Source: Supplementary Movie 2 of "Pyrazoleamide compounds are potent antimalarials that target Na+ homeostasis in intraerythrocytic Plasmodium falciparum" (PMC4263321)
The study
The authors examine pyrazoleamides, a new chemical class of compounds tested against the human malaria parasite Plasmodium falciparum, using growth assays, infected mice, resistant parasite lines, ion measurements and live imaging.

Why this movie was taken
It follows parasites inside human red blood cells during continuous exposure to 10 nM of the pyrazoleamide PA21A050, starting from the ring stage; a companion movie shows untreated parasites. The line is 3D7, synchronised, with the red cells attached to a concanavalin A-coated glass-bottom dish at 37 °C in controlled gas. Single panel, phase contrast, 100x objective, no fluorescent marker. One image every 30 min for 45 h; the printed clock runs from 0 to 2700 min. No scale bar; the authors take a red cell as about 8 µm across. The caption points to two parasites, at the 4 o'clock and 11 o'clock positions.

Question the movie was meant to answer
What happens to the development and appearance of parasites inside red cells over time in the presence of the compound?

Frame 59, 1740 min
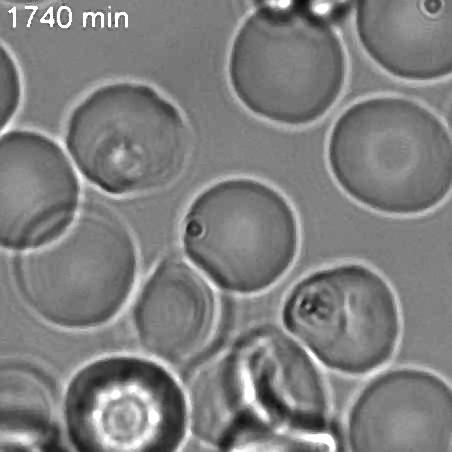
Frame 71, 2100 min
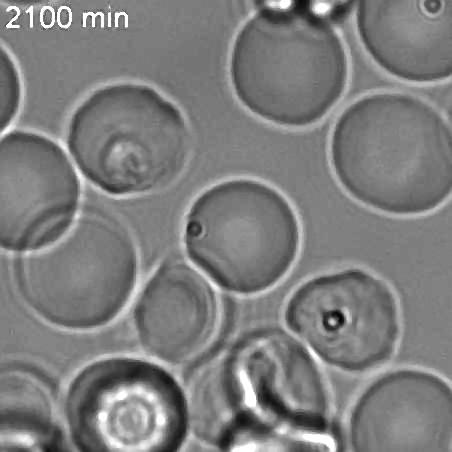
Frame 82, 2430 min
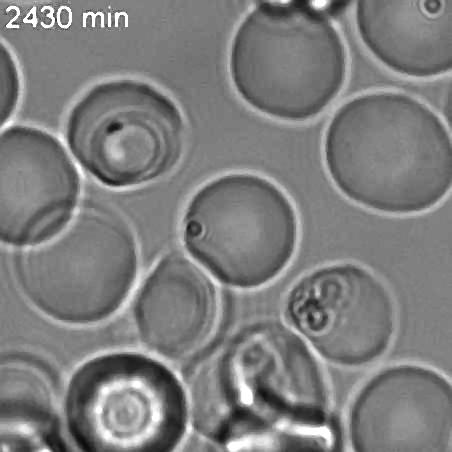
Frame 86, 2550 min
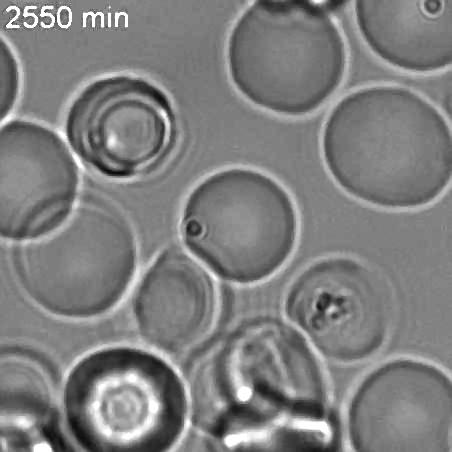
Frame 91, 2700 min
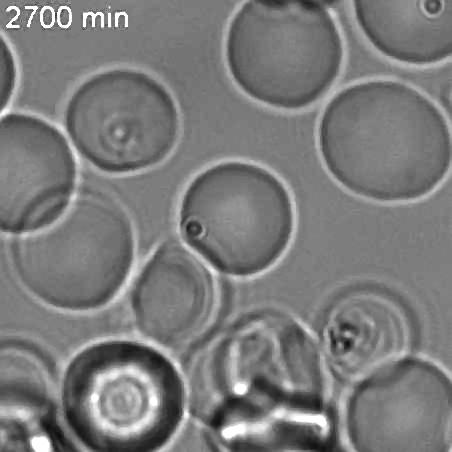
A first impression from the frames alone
The compartment that swells may be a pigment-free vacuole pushing the parasite aside, not the parasite body itself. Seen: from 2430 to 2550 min a smooth, uniformly pale sphere with a strong rim fills much of the host. The dark granule and a small bright spot lie at its edge and do not move into its middle. Before this, the granule circled the bright interior. Known: haemozoin normally lies inside the parasite's digestive vacuole, and other work reports that blocking PfATP4 swells parasites and infected cells. Inference: if the sphere were the whole parasite, its pigment could sit anywhere inside. A clear core with pigment held at the margin suggests water collecting in a separate space, such as the parasitophorous vacuole or one large vesicle, with a small parasite pressed against its side. Which compartment takes up the water matters for how failed sodium export kills the cell. Alternative: the sphere is the swollen parasite, its digestive vacuole is pushed to the edge, and fringes from a thick cell exaggerate the nested rings.

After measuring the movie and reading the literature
Pale sphere with pigment at its edge
In one of the two drug-treated malaria parasites filmed, a smooth pale sphere about 4 µm across appears with the dark pigment at or just outside its edge and then collapses within 30 minutes; the pictures cannot tell whether it is the swollen parasite or a separate water-filled space.

The test that would decide this claim, labels for each compartment with a focus series, cannot be run on an unlabelled single-plane movie. What follows is one cell of two.

Malaria parasites export sodium through PfATP4. The drug here disrupts sodium balance, and the authors report that the parasite swells and bursts at 2,400-2,600 min in this movie. The first reader asked whether the swelling sphere is instead a pigment-free space beside the parasite.

Seen. In all five frames from 2430 to 2550 min a smooth pale sphere about 4 µm across sits in the 11 o'clock red cell. Its rim sharpens while an uninfected neighbour stays equally sharp, so whole-field defocus is not the cause. The pigment granule lies at 0.96-1.10 rim radii in the four frames where the automatic search found it, and stays at the left from 2460 min. By 2580 min the sphere is gone and the red cell outline remains. The observation is real.

Against a separate space. The rim radius does not grow smoothly in the fits. A less stable fit puts the granule at the parasite edge as early as 990-1440 min, so an edge position is not peculiar to this stage. The outer rings are fringes and the granule is defocused, so the true boundary may lie further out and enclose it. No second parasite body is resolved. Fig 5 shows a treated parasite with the same pale body and pigment at its margin but inside the outline; the mean treated diameter in the text is 4.6 µm.

For a separate space. The granule does sit at or outside the first rim. Some smears of treated parasites show large unstained holes, though untreated rings do too. Another group describes 'vacuolated or swollen' parasites after two other PfATP4 inhibitors.

Repeats. The second treated parasite breaks into granules without a sphere; the untreated movie shows none.

Judgement, all inference. A swollen parasite with pigment pressed to its edge is most likely (48%), an internal watery vacuole next (34%), and the parasitophorous vacuole lumen least supported of the biological readings worth testing (10%). Neither sodium as the cause nor the compartment is tested by these frames. The swelling and bursting are already in the source paper. What remains is a pigment position in one cell that does not settle which compartment swells.

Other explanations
1) One large watery, pigment-free vacuole inside the parasite, cytoplasm and pigment pushed aside: about 34%. For: granule at or outside the rim; smooth interior; Giemsa pictures of pyrazoleamide-treated parasites with a large unstained hole (Supp Figs 1D and 2E); poorly stained centres after two other PfATP4 inhibitors (PMC6635429). Against: vehicle rings in the same panels have holes too, and the supplement caption I read calls the treated forms only pyknotic; n = 1 live cell.
2) Water in the parasitophorous vacuole lumen, parasite pushed aside (the first reader's example): about 10%. For: pigment and bright spot stay on one side. Against: no separate parasite body is resolved, and the lower-left crescent merges with the host edge and first fringe. The vacuole membrane is understood to let small solutes through, which makes sustained swelling harder (background knowledge, not tested).
3) Local focus or diffraction dominates: about 5%. For: outer rings are fringes and the granule is defocused late on. Against: neighbour sharpness is unchanged while the sphere appears and vanishes. A local tilt or lift of this cell is not excluded.
4) Swollen digestive vacuole: about 3%. Against: the pigment is not in the sphere.

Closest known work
Nearest: PMC4263321 (source, opened): the same event in the same movie, read as parasite swelling and bursting. Left over: the granule at or beyond the first rim in 1 cell, and the open question of compartment.
PMC6635429 (passages opened): after cipargamin or MB14, parasite centres stain poorly, 'vacuolated or swollen'; fixed smears, no pigment tracking or compartment label.
PMC4881962 (passages opened): PA21A050 and KAE609 for 2 h; electron microscopy shows schizont-like changes; no single large clear vacuole in the passages read.
PMC5995868 (passages opened): swelling of isolated parasites; volume only.
PMC8865471 (passages opened): parasite expulsion after cholesterol removal, with membrane labels; a different event.
PMC10072447 (passages opened): cation channel at the parasite membrane; no large vacuole in the passages read.

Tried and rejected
Whole-field focus jump or duplicate frames: rejected. Outer ring as a membrane around a crescent-shaped parasite: not supported. Bright-to-dark circle fit: locked on the bright spot or outer fringe, not used for size. Right-arc fit: non-monotonic, reached its limit in frame 81 and understates the rim. Repeat in the 4 o'clock parasite: not seen. Sphere in untreated cells: not seen. A remembered PfATP4 swelling paper could not be found and is not used. My first draft slightly favoured a separate internal vacuole; the contrary measurements above moved me to the swollen parasite.

